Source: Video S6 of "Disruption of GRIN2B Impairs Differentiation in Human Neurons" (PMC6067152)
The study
The authors make forebrain neural progenitors and neurons from human induced pluripotent stem cells, with CRISPR-engineered or patient mutations in GRIN2B, a subunit of the NMDA-type glutamate receptor, and test what the gene does in developing neurons.

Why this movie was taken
It is one of four matching movies (control, patient, RD, LOF) of cultures differentiated for 21 days. This one shows the LOF line, in which both GRIN2B alleles carry in-frame deletions in the region coding for the glutamate-binding pocket. Single greyscale panel; cells are loaded with the calcium indicator Fluo4 (brighter when calcium rises). By the methods, pictures were taken every 400 ms for 5 min, with vehicle (culture medium) added at picture 120 and NMDA (2 µM) at picture 240. An "NMDA" label is printed top left in the last frame. No clock or scale bar is visible in the two frames seen; whether the file contains the full recording is unsure.

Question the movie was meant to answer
Does Fluo4 signal in these cells change after vehicle or NMDA is applied, and if so in which cells, how much and for how long?

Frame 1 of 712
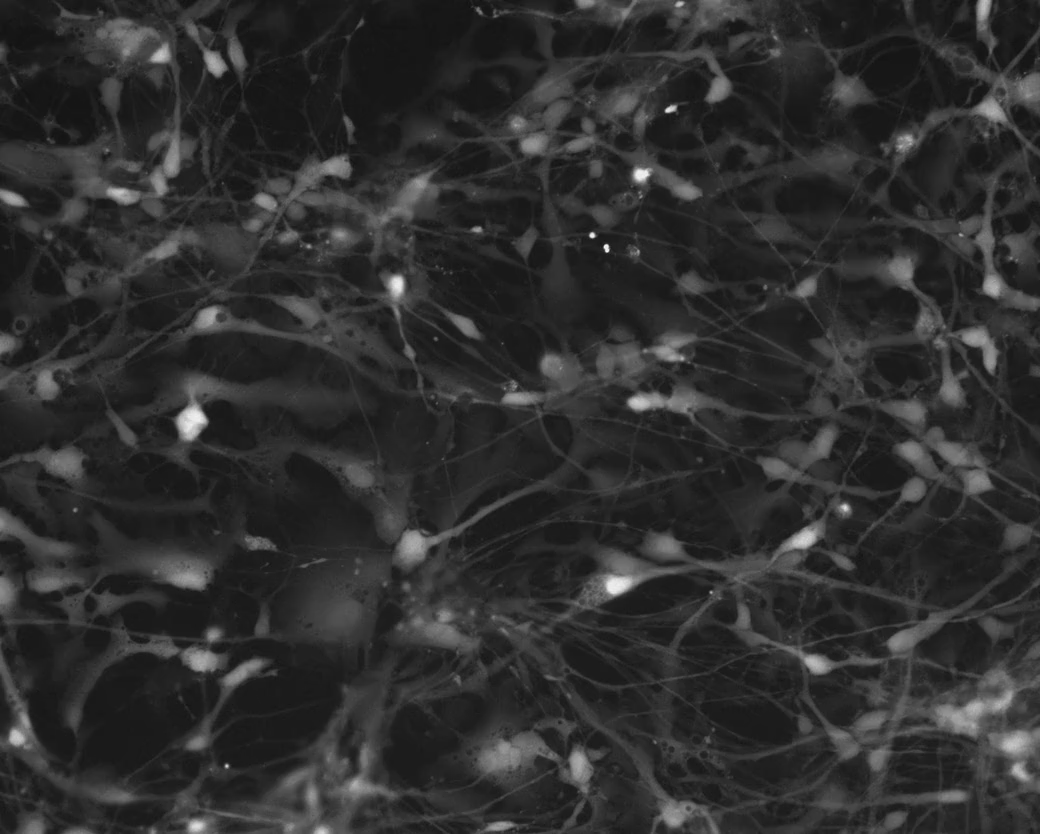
This is a young human forebrain culture, 21 days into differentiation, at what should be its unstimulated baseline. Neurons with compact, tapered or polygonal somata send thin neurites across one another in bundles, among broad, flat, dimmer cells that are probably progenitors or glia-like cells.

In neurons generally, pumps and exchangers hold resting cytosolic calcium near 100 nM, far below the outside level. NMDA receptors, built from GluN1 plus GluN2 subunits, let calcium in when glutamate and a co-agonist (glycine or D-serine) are bound and depolarisation has expelled the magnesium block. GluN2B, encoded by GRIN2B, dominates early in development and carries the glutamate site, which NMDA also occupies. Deletions in that pocket should cripple GluN2B-containing receptors, so NMDA should evoke little calcium entry unless other subunits compensate. Vehicle comes first, to show what adding fluid and medium does by itself.

Fluo4 fills somata and neurites, so most cells are loaded and have largely intact membranes. A few somata are much brighter, which could mean high calcium, but thick rounded bodies, heavier dye loading or failing health would look the same. Small intense spots and grainy bodies are probably debris or dying cells. One frame cannot reveal activity; each cell's later change from this baseline will.

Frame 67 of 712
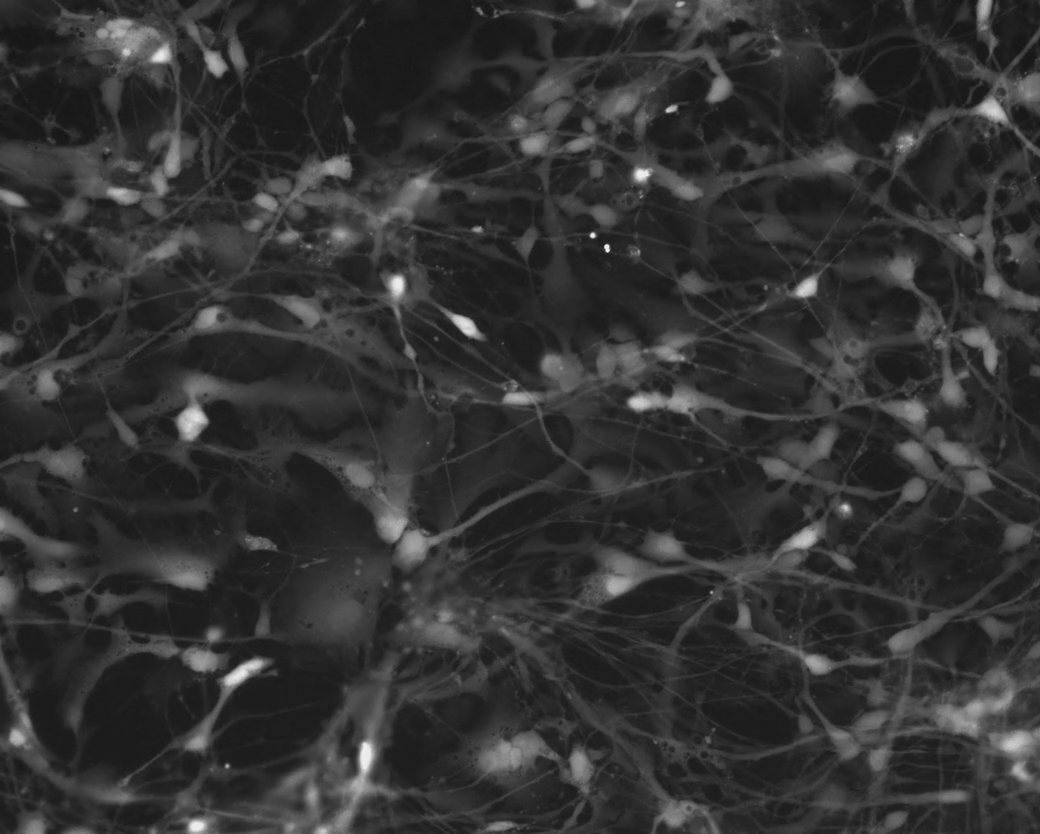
Individual cells are raising and lowering calcium on their own, before any scheduled addition if frames match pictures (vehicle is due at 120). The soma low in the culture, within a neurite bundle, brightens first and stays high. A tapered neuron in the upper right follows, then a spindle-shaped one near the centre. The cell beside the central polygonal soma rises late, together with the broad process above it, and an elongated lower-left cell climbs gradually, its thin neurite now bright too. Most neighbours barely change, so neither focus drift nor a synchronous network burst explains this.

One soma that began very bright, right of centre, fades early and stays dim, so at least part of its signal was probably a calcium rise being cleared by pumps and exchangers.

Rises lasting many seconds suggest immature spontaneous transients, probably driven by voltage-gated channels or store release, rather than single spikes. The cells can still signal with calcium, and any drug response must exceed this background.

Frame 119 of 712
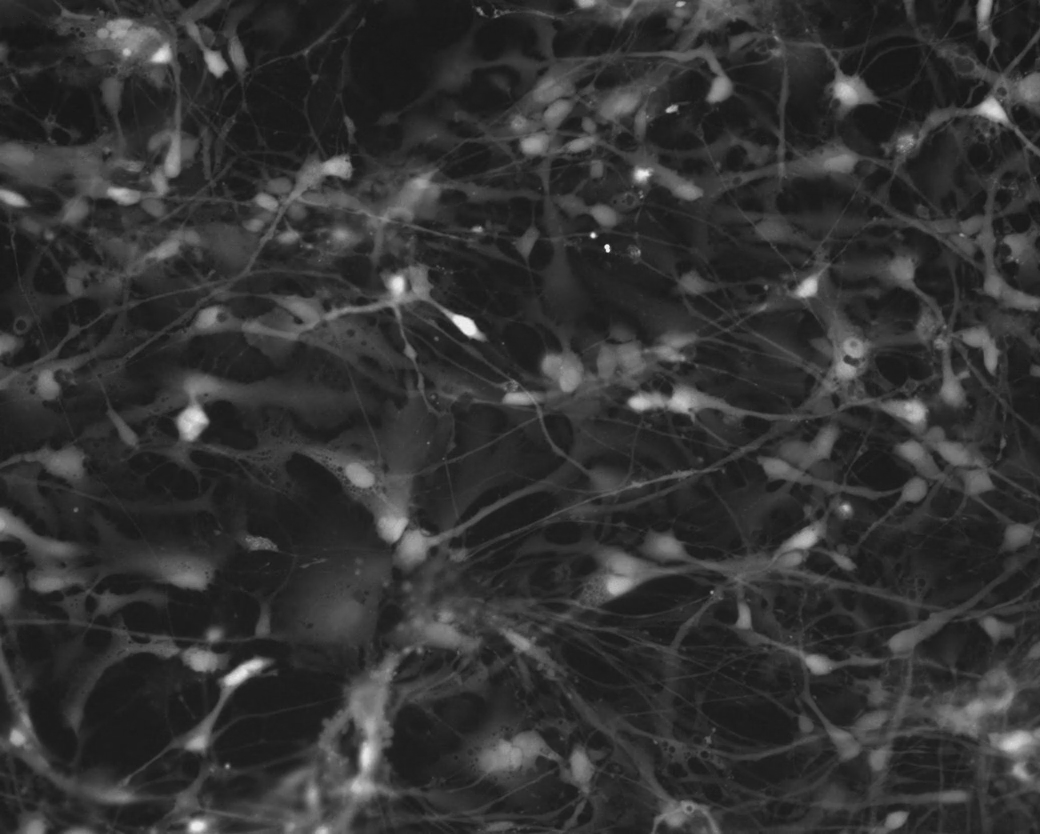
Spontaneous calcium signalling spreads to new cells, still apparently before the scheduled vehicle, so it needs no added NMDA. Beside the bright soma low in the culture, a branched cell with scalloped arms roughly doubles its signal early and stays raised, while that soma starts to clear its own, losing about a fifth late in the interval. What I called a neurite bundle there is therefore partly this cell, perhaps glia-like.

A cell next to the bright rounded soma above centre then rises with its long process. A beaded neurite right of centre follows, and a tapered neuron near the upper right climbs gradually. A cell with a ring-like bright body lights up on the right, gaining most from about frame 83 onward. The spindle-shaped neuron stays high.

The order jumps between distant cells, which argues against one travelling wave. Slow, sustained rises in broad cells fit IP3-driven store release with store-operated entry; those filling thin neurites probably involve voltage-gated channels. The movie cannot separate these routes, and a late rise could be mistaken for a vehicle response.

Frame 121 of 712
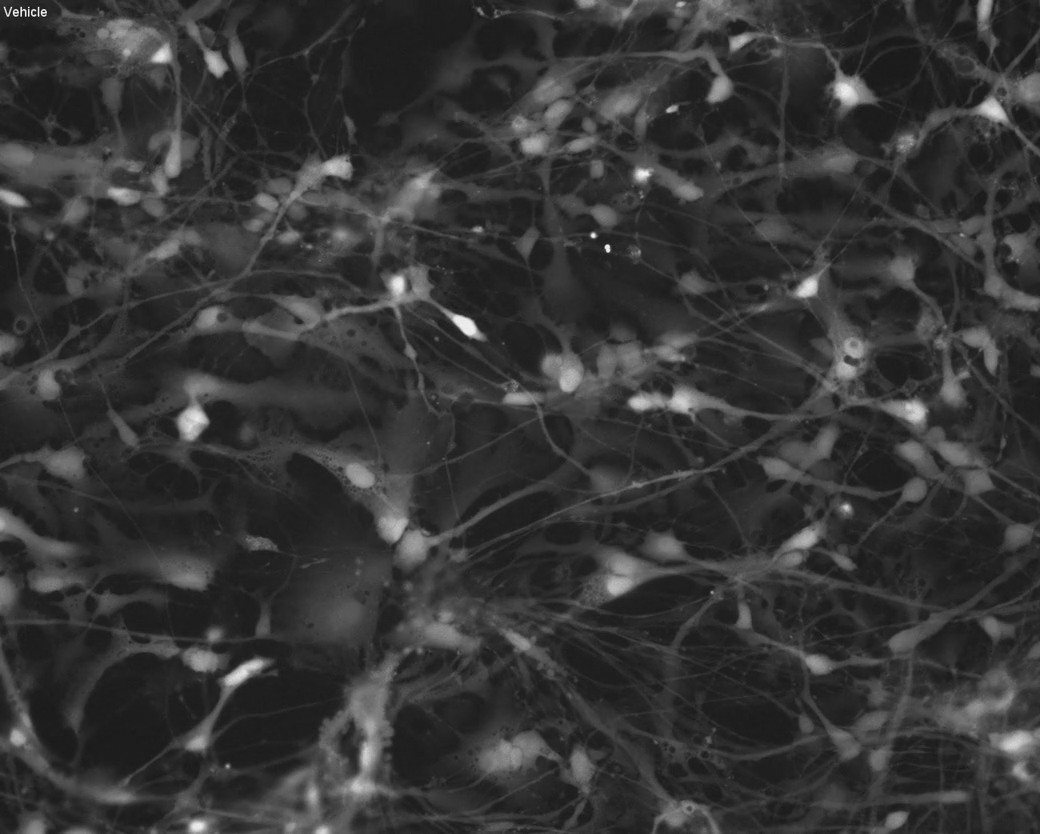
The vehicle addition has now begun: its label appears, which supports matching frames to pictures and places all the earlier activity before any added fluid. A few separate cells raise their calcium at this point. A tapered neuron near the top right, barely distinguishable before, now more than doubles its signal along with its arching process, and the large soma below it brightens further. One member of the paired somata near the centre and a soma nearer the right edge also rise. Most neurons and broad cells hold their level, so the culture as a whole has not responded, and the slight lift seen even between cells is stray light or fluorescence in the fluid rather than calcium.

About 4% of the cells jump by more than a fifth together, against one or two cells in a typical step of the baseline, so coincidence alone is unlikely. Fluid movement, released ATP or glutamate and glycine in the medium could have triggered them. However, a few other cells, including the soma low in the culture, drop just as abruptly, so an unseen pause in recording during the addition may have made gradual changes look sudden. Whether more cells join in, and how long these rises last, will help decide.

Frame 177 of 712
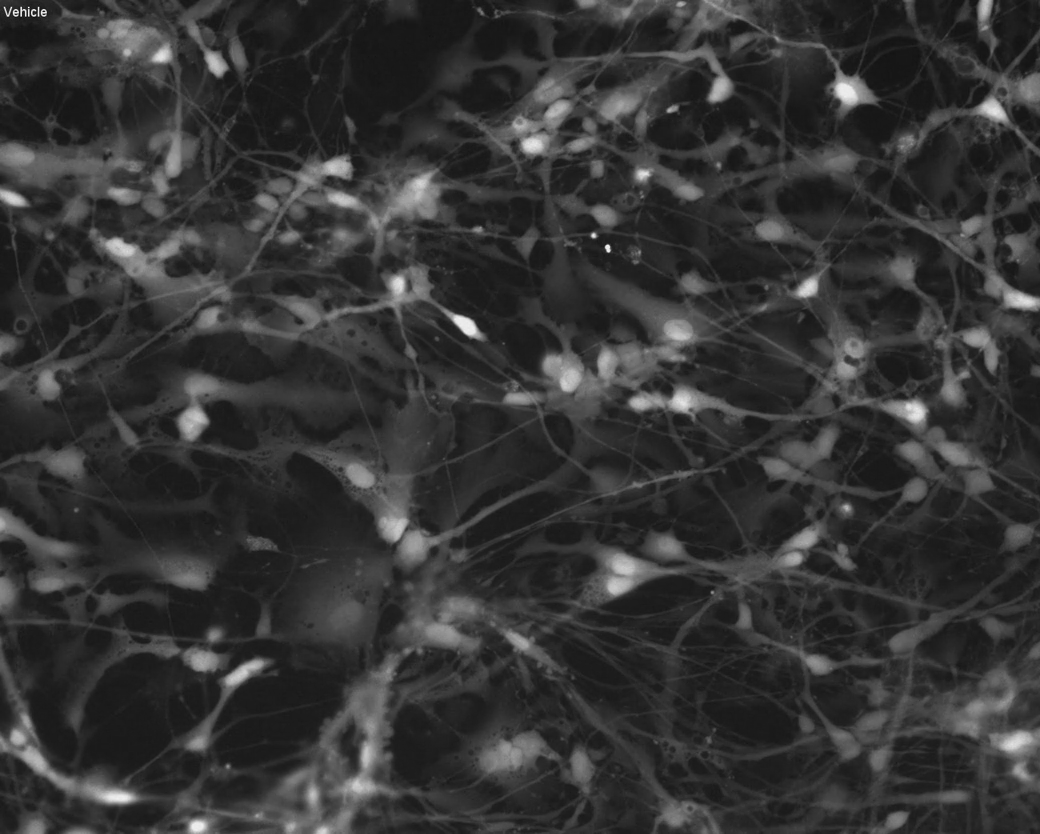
The culture gives only a loose, staggered answer after vehicle: over roughly 22 seconds most cells drift up by less than a tenth, while about one in five gains more than a fifth, somewhat more than the one in eight in comparable baseline stretches. The thick curved process in the lower left starts to rise, and the irregular cluster above the spindle-shaped neuron and a cell at the far right edge brighten by about frame 151. A broad cell in the upper left then fills with signal, and the upper of two oval bodies where neurites converge right of centre climbs gradually. Last, a flat cell right of centre reveals its oval nucleus and wide process within about 2 seconds.

The tapered neuron near the top right that jumped at the addition has meanwhile lost most of its rise, so its response lasted under half a minute, while the large soma below it stays raised and the ring-like cell starts to clear. Pumps and exchangers evidently still work in these cells.

These staggered onsets weaken my idea that the cells rising at addition were starting one common response. Several late responders are broad, which fits slow store release in progenitors or glia-like cells, perhaps through ATP receptors if fluid flow released ATP. Spontaneous activity remains equally plausible. NMDA must produce more than this scattered recruitment to count as a receptor response.

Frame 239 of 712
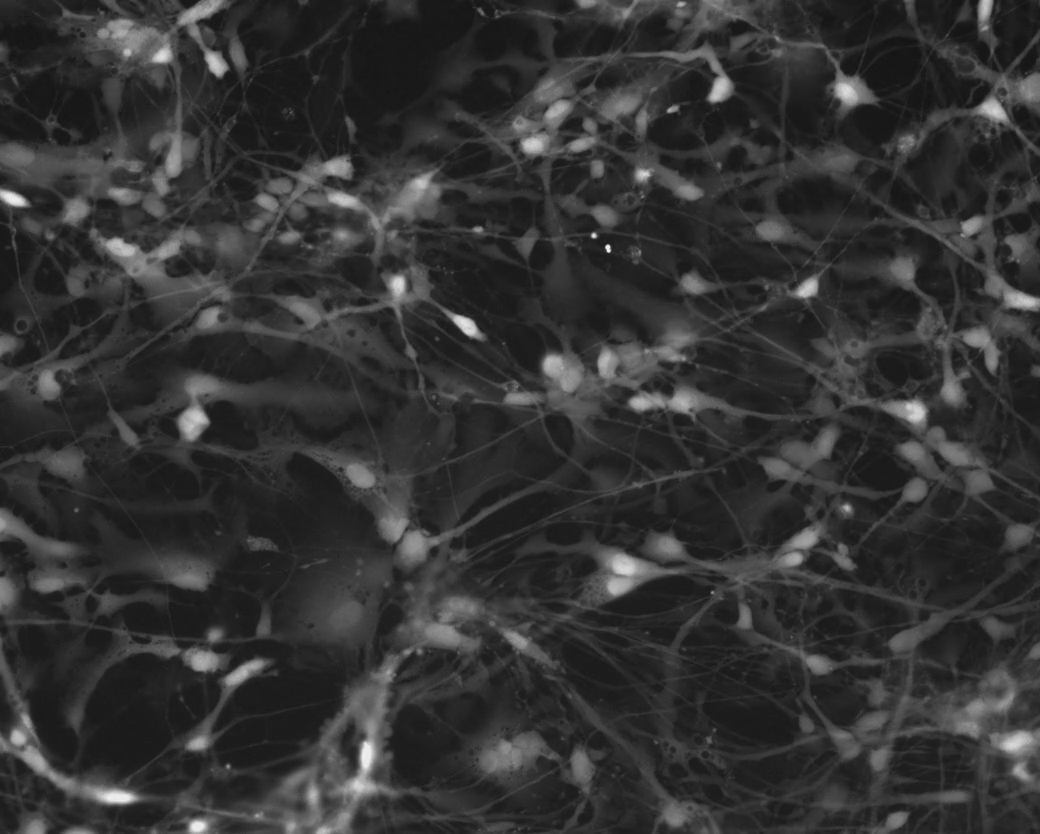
The culture is now mostly clearing its earlier calcium rises, and no collective vehicle response has built up by the time the vehicle label disappears, just before NMDA is due. The flat cell right of centre peaks around frame 199, then its nucleus and wide process fade together over the next 16 seconds or so. Most of its neighbours change far less, so this is a real transient ending, probably as SERCA pumps refill stores and membrane pumps and exchangers export calcium. The ring-like cell also falls back, as does the broad cell at the far left edge; the brighter of the paired central somata and the spindle-shaped neuron dim partly.

A few cells go the other way. The soma low in the culture brightens again early, so it can signal repeatedly, and a process at the top left lights up by frame 199. A soma in the left-hand group gives a shorter transient near frame 217, and the second of the paired central somata climbs while its partner falls, so touching cells handle calcium separately. Activity therefore stays cell by cell, lasting tens of seconds. That makes a direct vehicle effect less likely, though vehicle could still have triggered individual cells. NMDA will meet cells in different calcium states, so each needs its own baseline.

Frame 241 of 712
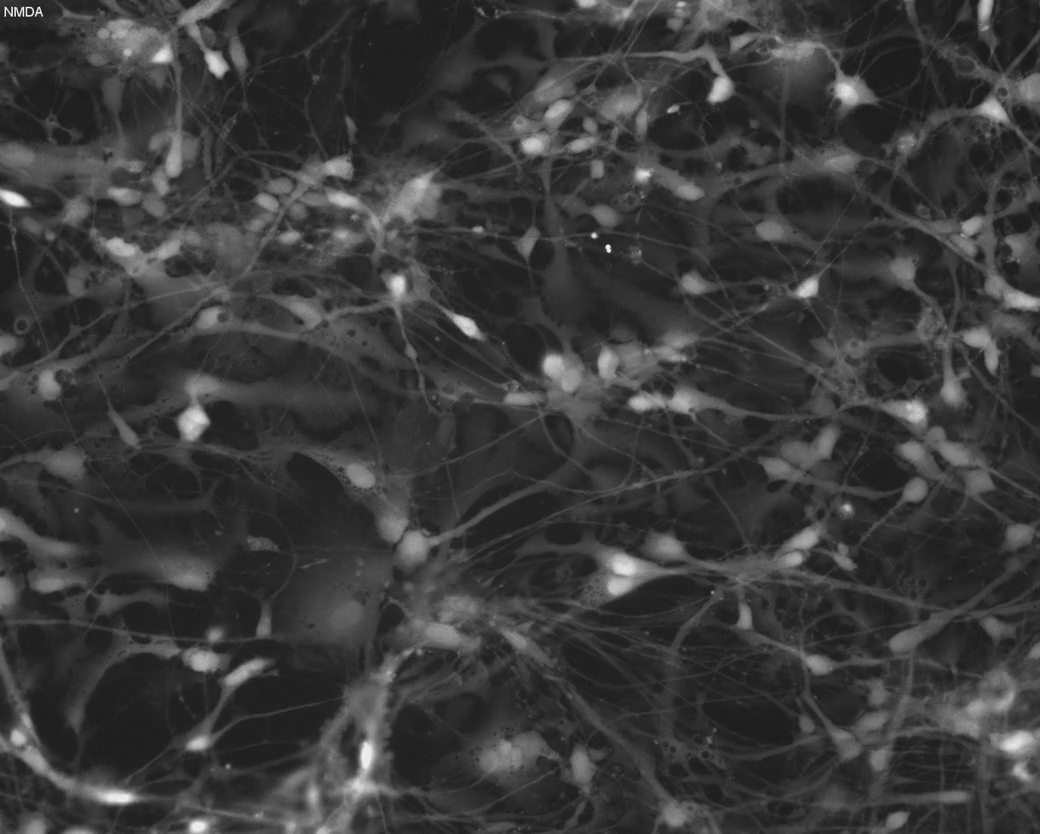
NMDA has just been added, and the culture as a whole does not raise its calcium: the typical neuron, including the paired central somata and the soma low in the culture, keeps the level it had before. A brief lift over the whole field, including cell-free areas, is stray light or fluorescence in the added fluid, not calcium.

A scattered minority does respond. The strongest is a broad cell near the top right, beside the bright stellate soma, whose signal about doubles in its body and overlying process. The tapered neuron next to it, which jumped at vehicle, jumps again by about two thirds, and the small diamond-shaped neuron above centre and another upper-right neuron gain roughly a third. About 7% of cells rise by more than a fifth, compared with 4% at vehicle. A neuron answering both fluids suggests flow or released ATP at least as much as NMDA receptor opening, and an unseen pause could have compressed slower changes. Part of the change in dim, thin neurites may be a small focus shift.

NMDA receptors open within milliseconds of binding agonist. At this same moment in the matching control culture the typical cell has already gained about half its signal, so 2 µM NMDA works there despite magnesium. In this line the immediate entry is missing in most cells, which fits a damaged GluN2B pocket.

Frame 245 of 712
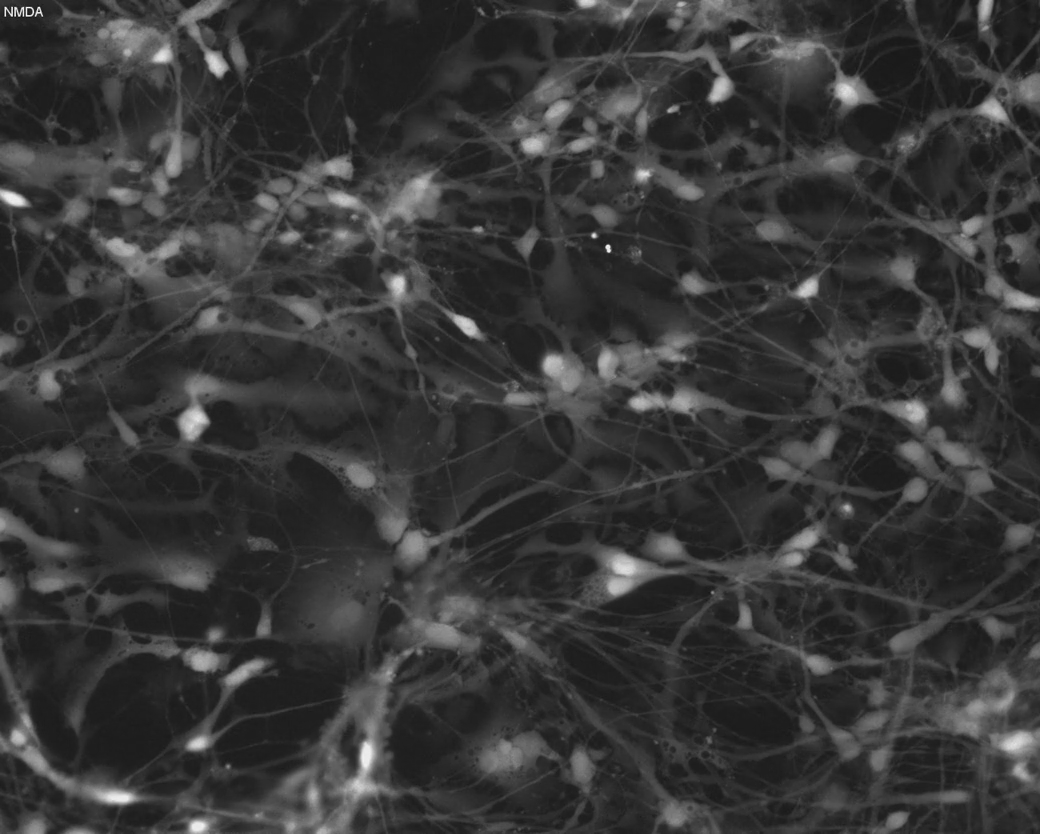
The culture still shows no collective calcium rise about 2 seconds after the NMDA label appeared: the typical cell has changed by only a few percent. Neurons across the field, including the paired central somata, the bright pair where neurites converge right of centre and the spindle-shaped cell, hold their Fluo4 level or dim very slightly. The broad top-right cell that lit up at the addition stays raised, and the tapered neuron beside it climbs a little further, but the rise does not spread beyond them. The brief lift over the whole field is already fading, as expected for stray light or fluorescence in the fluid.

Once agonist arrives, strong NMDA receptor opening should raise Fluo4 signal within about a second. In the matching control culture the typical cell has by now nearly doubled its signal, which argues against a low dose, magnesium block or immature expression as general reasons for silence at this stage of differentiation. The steady somata here therefore suggest that little calcium is entering through NMDA receptors yet. That fits a damaged glutamate pocket in GluN2B, but slow mixing in this particular well would look the same, and the following tens of seconds are needed to separate the two.

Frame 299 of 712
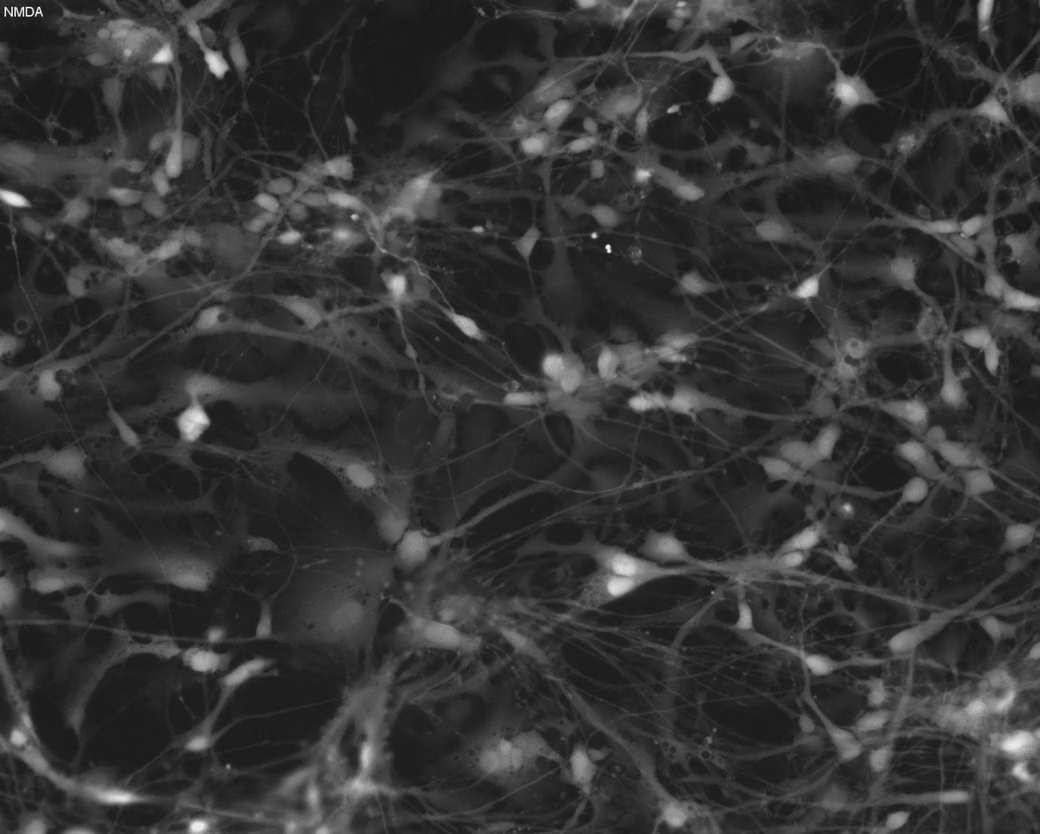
About 22 seconds into NMDA, one region of the culture begins to raise calcium together. From about frame 273 to 289, many somata and neurites among the dense fibres at the lower right start a smooth climb, gaining roughly a quarter by frame 299, and some somata by half. The total light from this region rises too, by about a fifth, so sharper focus cannot explain it. Elsewhere cells stay flat or clear calcium: the typical upper-left cell loses about a tenth.

The soma low in the culture falls steadily from about frame 273 and is well below its plateau by 299, while the scalloped cell beside it loses only a little. A soma near the right edge and a tapered lower-left cell also fade, probably as pumps and exchangers remove calcium. The beaded neurite leading to the spindle-shaped neuron becomes distinct while that soma slowly dims.

Cells rising side by side at the same smooth pace differ from the scattered transients before NMDA and suggest a shared cause. The drug may be reaching this side first, or weakened receptors may be depolarising the neurons slowly until voltage-gated channels open. The delay is still abnormal, because the control cells responded within about a second. Damaged GluN2B fits that, but slow mixing in this well is now a real alternative.

